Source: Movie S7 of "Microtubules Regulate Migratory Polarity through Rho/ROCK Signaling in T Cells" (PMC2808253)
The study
The authors treat T cells with drugs that act on microtubules or on Rho/ROCK signalling, film them on the integrin ligand ICAM-1, and examine cell shape, polarity and movement. Most of the work uses the leukaemia line CCRF-CEM.

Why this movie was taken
It is the drug-treated half of a pair in primary human cells; Movie S6 shows human T-lymphoblasts without the drug. The cells come from human peripheral blood, stimulated with phytohaemagglutinin and grown with IL-2 for 10 to 15 days. They were plated on ICAM-1-coated glass-bottom dishes in medium with serum, and loose cells were washed off. Nocodazole (20 µM), which depolymerises microtubules, was added. The label in the frame reads "human PBLs nocodazole". Single panel, transmitted light in grey, no fluorescent marker. One frame per second; the printed clock runs from 0 to 69 s. No scale bar is given. The caption mentions no chemokine.

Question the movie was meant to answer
What do the outline, surface and position of primary human T cells do, second by second, in nocodazole, and does this resemble the CCRF-CEM line?

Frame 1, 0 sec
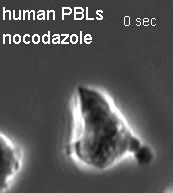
A primary human T-lymphoblast, activated and expanded in IL-2, sits on ICAM-1, the ligand for its integrin LFA-1. On this surface T cells normally polarise: actin polymerisation pushes out a flat leading lamella, LFA-1 grips beneath it, and RhoA, ROCK and myosin II contract the rear and pull the uropod along. Microtubules usually run back from a centrosome near the uropod. In other cells they also hold the Rho activator GEF-H1 inactive, so nocodazole can release it and raise actomyosin contractility. The movie therefore asks whether a primary T cell without microtubules keeps a stable front and moves, or contracts and blebs as the study may find in CCRF-CEM.

The drug is already present, though its exposure time is not stated. The central cell is not round but drawn into an angular, lopsided body, with one pointed end and no obvious broad, thin lamella. At one basal corner it bears two rounded, smooth, phase-dense knobs in a row, and smaller ones lie on the opposite flank. These are probably blebs, where pressure pushes membrane off the cortex, but a uropod remnant or attached fragment could look similar. A single frame cannot show whether they are growing, or which end leads.

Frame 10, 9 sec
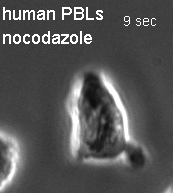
The T cell is squeezing itself into a longer, narrower shape within seconds, so its cortex can still contract and deform quickly in nocodazole. The pointed apex first puts out a small nub at about 3 to 6 s, then widens into a blunt, dark tip by 8 to 9 s. Meanwhile the flank on the large knob's side bows outward and the rounded base flattens and draws up behind the apex. Actomyosin contraction at the base and sides is probably pushing cytoplasm toward the apex, which inflates where the cortex is weakest; local actin polymerisation could also extend it. Front and rear both shift toward the apex, but this could still be reshaping rather than migration.

The small knob on the opposite flank shrinks into the basal corner, as a retracting bleb would. The row of two knobs becomes a single large one close to the body. It looks larger but also paler and blurrier by 6 to 9 s, so it has probably lifted off the focal plane; modest inflation is not excluded, and a uropod remnant remains possible. The neighbouring cell's knobbly edge also smooths and draws back.

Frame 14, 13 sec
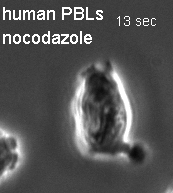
The T cell's apex is breaking into several small protrusions while its rear narrows, which looks more like pressure-driven blebbing than one spreading lamella. The tip first broadens, turning the tapered body into a barrel. A faint spike shows at one shoulder by about 12 s, and one second later two or more dark nubs stand along the tip with a gap between them. That speed and patchiness suit cytoplasm pushed through weak spots in a contracting cortex, though small actin-driven ruffles could look similar.

The base corner opposite the large knob draws inward and the base shifts slightly toward the apex, so contraction at the rear probably supplies some of the pressure. The flank also pulls away from the knob, leaving it on a short neck. The knob becomes more compact and follows the rear, so a uropod-like tail now seems likelier than an inflating bleb.

The neighbouring cell's smooth edge sprouts rounded knobs from about 11 s, so its blebbing has resumed and is not unique to the central cell.

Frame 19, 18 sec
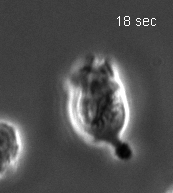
The T cell is contracting its rear into a single tail, so it can build a front-to-rear axis even in nocodazole. From about 15 s the flat base rounds up at the corner opposite the knob, and by 18 s it tapers into a short neck. The knob darkens, sharpens and swings in behind the body without clearly changing size, so it is attached and not fixed to the ICAM-1. This strengthens the reading of a uropod-like tail, probably shaped by RhoA/ROCK-driven myosin II.

The front widens as the rear narrows. A nub at the tip rounds up around 16 to 17 s and has thinned by 18 s, as a brief bleb would. The shoulder farther from the tail instead spreads as a fainter, probably thinner sheet, so actin-driven protrusion may be acting alongside the pressure-driven blebbing favoured earlier. Base and tip both shift forward, but the knob barely does, so net migration remains unproven.

The neighbouring cell's knobs merge back into a smoother outline by 16 s, consistent with blebs retracting within seconds.

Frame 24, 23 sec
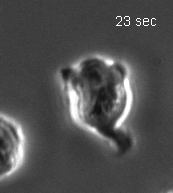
The T cell keeps its tail but does not hold a single leading edge, as if its contractile rear survives in nocodazole while its front stays unstable. From about 20 s a dark nub grows at the shoulder farther from the tail, and by 22 to 23 s the opposite shoulder bulges while the tip between them rounds into a smooth dome. These separate rounded bulges suit pressure-driven blebbing; actin-rich ruffles remain possible. The fainter sheet noted at 18 s has not become a broad lamella, so it is weaker evidence for actin-driven spreading.

The rear tapers further, and the knob loses its sharp, round form as it and its neck merge into one thick tail. This continuity favours a uropod-like tail, with cytoplasm probably moving between it and the body. The tail end draws forward slightly, but the tip does not advance, so the cell shortens and widens at the front rather than clearly migrating.

The neighbouring cell's ragged edge rounds out smoothly.

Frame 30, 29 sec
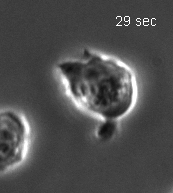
The T cell is squeezing its tail back into a knob on a narrow neck, so the tail's earlier merger with its neck was temporary. As the rear of the body rounds up from about 25 s, the tail shortens, swings beneath the body and draws forward. A constriction then sharpens by 28 to 29 s. Cortical contraction at the neck, probably driven by myosin II, could force tail cytoplasm into the body. The swing shows that the tail is at most weakly held to the ICAM-1.

The front still changes site. The bulge on the tail-side shoulder flattens into a smooth curve by about 27 s, as a retracting bleb would. The opposite nub broadens into a dark, pointed wedge continuous with the body. A small spike appears near the tip at about 27 s and grows. These angular shapes suit actin-supported protrusion better than simple round blebs, so both may operate. The rear gains more ground than the tip, so the cell mainly rounds up, without clear migration.

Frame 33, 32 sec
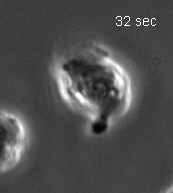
The T cell is now filling in its front between the wedge and the spike, so a thin, broader protrusion can form briefly in nocodazole. By 30 s the notch between them has straightened. A faint grey sheet then extends past the dense cell edge, spanning both by 31 s. The spike now stands out within it, perhaps as an actin-rich rib in a thin lamella or a fold at its margin. This gives the actin-driven spreading I had marked down at 23 s fresh support, although a shallow, organelle-free bleb could look as faint.

The rear keeps its knob on a neck, so the tail persists while the front is remodelled. The abrupt narrowing and doubled edges at 32 s should not be read as contraction, because the neighbour blurs simultaneously, pointing to a focus shift. The knob instead sharpens, so it probably lies at a different height from the body's rim. Both cells also shift sideways together, which is no evidence of migration.

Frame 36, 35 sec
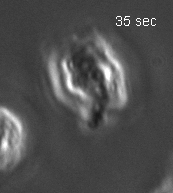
The T cell is shifting its front and its tail forward almost together, so it may be stepping ahead rather than only lengthening. Between 32 and 35 s the front gains roughly a tenth of a body length and the tail end a little less, while the neighbour moves less than half as far as the front. Blur could widen the front's halo and exaggerate its gain, but it would not draw the tail end forward. The knob and its narrow neck persist at 33 s, but by 34 s they form one thicker, continuous tail, much as they did around 23 s. If that is real, the neck constriction relaxes within about a second, allowing cytoplasm to pass between body and tail. That would suit a cortical contraction that comes and goes better than a permanent pinch.

At the front, the wedge at the shoulder farther from the tail loses its sharp corner after 33 s, and the dense cytoplasm reaches farther forward in a narrower column. Pressure from contracting flanks could drive this, though actin-driven protrusion is not excluded. The faint sheet can no longer be followed.

The neighbour blurs further too, so the focus is still drifting, and the apparent narrowing and lost neck remain provisional. The advance could be crawling or the sliding of a weakly attached cell.

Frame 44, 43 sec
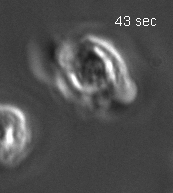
The T cell finishes a forward step and then turns its protrusion sideways, so in nocodazole its axis is not stable. The front extends until about 37 s, and the tail end is drawn after it by roughly a quarter of a body length between 35 and 40 s, while the neighbour hardly advances. Extension followed by rear retraction is how a contractile rear, probably powered by myosin II, carries a cell forward, so crawling is plausible; sliding of a weakly attached cell is not excluded. The step is not sustained, because the old tip then pulls back into a smooth dome by 43 s.

From about 38 s a protrusion emerges at one front shoulder and pushes its halo steadily away from the body. It could be a pressure-driven bleb or a thicker actin-driven pseudopod. The dark patch there does not settle its shape, because defocus has turned even the neighbour's interior from dark to bright. For the same reason, the tail's dark end breaking into paler fragments does not show that its contents have entered the body. A rounded bulge grows at the opposite rear flank by 41 to 43 s and may be a second bleb. The neighbour's edge also bulges briefly, then rounds.

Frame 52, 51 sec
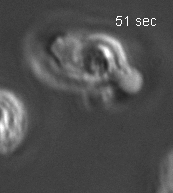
The T cell has stopped advancing and is reshaping along a new, tilted axis, with a spreading lobe at one shoulder and a bleb at the opposite rear flank. The lobe is a narrow point by 46 s, then widens into a broad, ragged protrusion that merges with the adjoining flank by 50 to 51 s. Its uneven margin and internal texture suit an actin-supported pseudopod better than a large, smooth bleb, although cortical tension may help to fill it. The dark core of the body shrinks to about half its area while the whole outline stays about the same size. Cytoplasm spreading into the lobe could do this, but so could defocus.

The rear bulge, by contrast, rounds into a smooth ball with a distinct neck and has not retracted after eight seconds, which strengthens the bleb reading. A small, pale knob stands out at the old tail site by 46 s, so the tail had probably persisted. It then becomes indistinct, which at this focus is no proof of retraction.

The neighbour moves forward by about a sixth of the central cell's length, but the central cell's body centre hardly moves, so a uniform drift of the field cannot explain both.

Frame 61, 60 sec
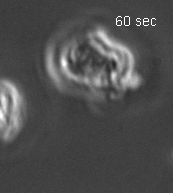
The T cell is collapsing the elongated axis it had at 51 s, taking back both end protrusions while a new one forms between them. Dark, granular cytoplasm extends from the compact body into the shoulder lobe by 54 s. The lobe's ragged tip then draws in, and by 60 s lobe and body are one rounded mass. The lobe was therefore not a stable new front, though this does not show whether actin or pressure built it.

The rear ball stays smooth until about 54 s, then shrinks quickly to a small, uneven knob by 57 to 58 s. This is the retraction that the bleb reading lacked; in other cells, actin and myosin II reassemble under the bleb membrane and pull it back. Meanwhile a small point on the flank between them grows into an angular ridge, perhaps an actin-supported protrusion or a fold left by contraction.

The neighbour shifts clearly while the bleb site barely moves, so uniform drift cannot explain this interval. The central cell mainly reshapes in place.

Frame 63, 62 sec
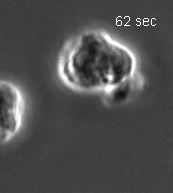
The T cell is now a compact, rounded body that still carries a rear knob, so it keeps some front-to-rear asymmetry in nocodazole without a broad leading lamella. The neighbour sharpens in step, which means refocusing explains most of the apparent inward move of the central cell's edge; I do not read it as contraction.

With the edge sharp, a dark, rounded knob hangs below the base, set off from the body by a constriction. Only faint, broken detail lay there at 60 to 61 s, so it probably came into focus rather than inflating within a second. It may be the old tail, or what remains of the rear bleb; a paler bulge beside it could also be the bleb's remnant.

The body keeps a blunt apex, and a crescent along the flank farther from the knob could be a shallow bleb or a thin fold. The shoulder lobe has not re-emerged. No migration is evident.

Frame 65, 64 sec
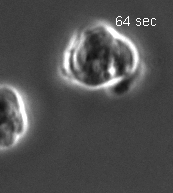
The T cell is lengthening again along its apex-to-tail axis, pushing out a blunt front while drawing its tail knob in, so the rear still behaves as a contractile pole in nocodazole. The apex rises over both seconds into a rounded dome, with a shallow indentation between it and the shoulder on the knob's side. Meanwhile the knob moves up against the base and its constriction becomes less distinct. Both cells shift sideways together, probably as drift, but the neighbour moves opposite to the central cell's apex and knob, so drift alone does not explain this change. Cortical contraction, probably through myosin II, could both pull in the tail and drive cytoplasm into the dome; actin-driven extension remains possible.

The paler bulge beside the knob thins along the flank, as a bleb remnant being resorbed might. The opposite crescent persists and becomes straighter, favouring a fold or thin sheet over a round bleb. The brief advance is not yet sustained migration.

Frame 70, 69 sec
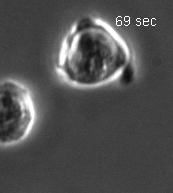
The T cell pushes a small new bulge from its apex while swinging its tail knob around the rear corner, so in nocodazole it still reshapes both poles without forming a stable lamella. From 66 s a dark nub grows beyond a smooth arc that becomes clearer beneath it. It is probably a bleb lifting off the older cortex, though the arc could instead be the nuclear margin. The arc joins the flank crescent's inner edge, so a shallow space around a compact body now fits better than the fold or sheet I favoured at 64 s.

The tail-side shoulder draws in and straightens, probably through cortical contraction, making the outline triangular. The knob stays dark and distinct as it pivots, so my 64 s reading of it being drawn in was premature.

The neighbour shifts the opposite way sideways and rounds. As the clip ends, the central cell's body lies about one body length from its start, with the knob still attached at its rear. The neighbour has moved about two-thirds as far but at different times, so uniform drift cannot explain the whole displacement; crawling and the sliding of a weakly attached cell remain open. Judging its resemblance to CCRF-CEM requires that line's movie.

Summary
T cells normally move on ICAM-1 by coupling an actin-driven front, LFA-1 adhesion and a RhoA/ROCK/myosin II-contracted rear. In nocodazole, this T-lymphoblast still deforms within seconds, but no broad lamella lasts. It starts angular with a rear knob (0 s), then lengthens and breaks its front into several protrusions (9–18 s) while the knob becomes a necked tail. Only a faint sheet appears briefly at the front (30–32 s). Front and tail then step forward (32–40 s). A side lobe (from 38 s) and a rear ball (from about 41 s) grow, then shrink back by 60 s; a rounded body with a knob sharpens (62 s) and becomes triangular (69 s). Contraction probably drives much of this, with some actin-based protrusion.

The body moves about four-fifths of its length in the first 38 s, almost nothing from 38 to 60 s, and slightly more by 69 s, about one body length in all. The neighbour covers about two-thirds as much, but over a third of a body length of that falls while the central body is stationary. One uniform drift cannot produce both paths; crawling or sliding of weakly attached cells could.

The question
The movie answers most of this. The outline changes every few seconds: tapered at 0 s, elongated with a tail at 18 s, rounded at 60 s, triangular at 69 s. The surface forms rounded, bleb-like bulges and more angular protrusions, clearest at 13–31 s; from about 33 to 61 s defocus even reverses dark and bright, so only outlines are reliable. Position changes by about a body length, with no certain substrate landmark to prove crawling.

The paired movies give the comparison. The untreated lymphoblast in Movie S6 keeps a broad, thin lamella and one trailing uropod through most of its 77 s, as reported for activated human T cells on ICAM-1 [PMC3428288]. The CCRF-CEM cell in nocodazole (Movie S5) also lacks a lamella, sprouts dark rounded knobs and turns its axis. The shapes therefore resemble each other. The primary cell differs in keeping a tail knob, moving its protrusion site more often, and being displaced farther: the CCRF-CEM centre moves less than a fifth of a cell length in 78 s. Each movie follows one main cell, so the resemblance is qualitative, and none shows Rho activity.

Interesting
1. The rear knob survives repeated reshaping and mostly trails, so rear identity may outlast microtubule loss, with an actomyosin uropod as the likely basis. Confidence is moderate, since defocus breaks the tracking. Live imaging of uropod markers such as CD44 or ERM proteins, with tubulin to confirm depolymerisation, would test this.

2. The cell advances while its front keeps extending and its tail follows, then stalls when protrusion turns sideways (38–60 s). Forward movement may therefore need a steady axis rather than a lamella. Confidence is moderate in the timing and low in crawling. Substrate-fixed beads, adhesion imaging and LFA-1 blockade would separate crawling from sliding.

3. The rear ball lasts from about 41 to 55 s, then shrinks within 2–3 s. In other cells bleb expansion ends after 10–30 s, but retraction takes 1–2 min [PMC4632591], so its retraction looks unusually fast. Strong contraction is one explanation: microtubule-depolymerising drugs, nocodazole included, make endothelial cells bleb, and for one such drug this runs through GEF-H1, Rho and ROCK [PMC7339229]. Confidence is moderate for the bleb and low for the cause. Live membrane, F-actin and myosin labels at fixed focus, with Y-27632, would test it.

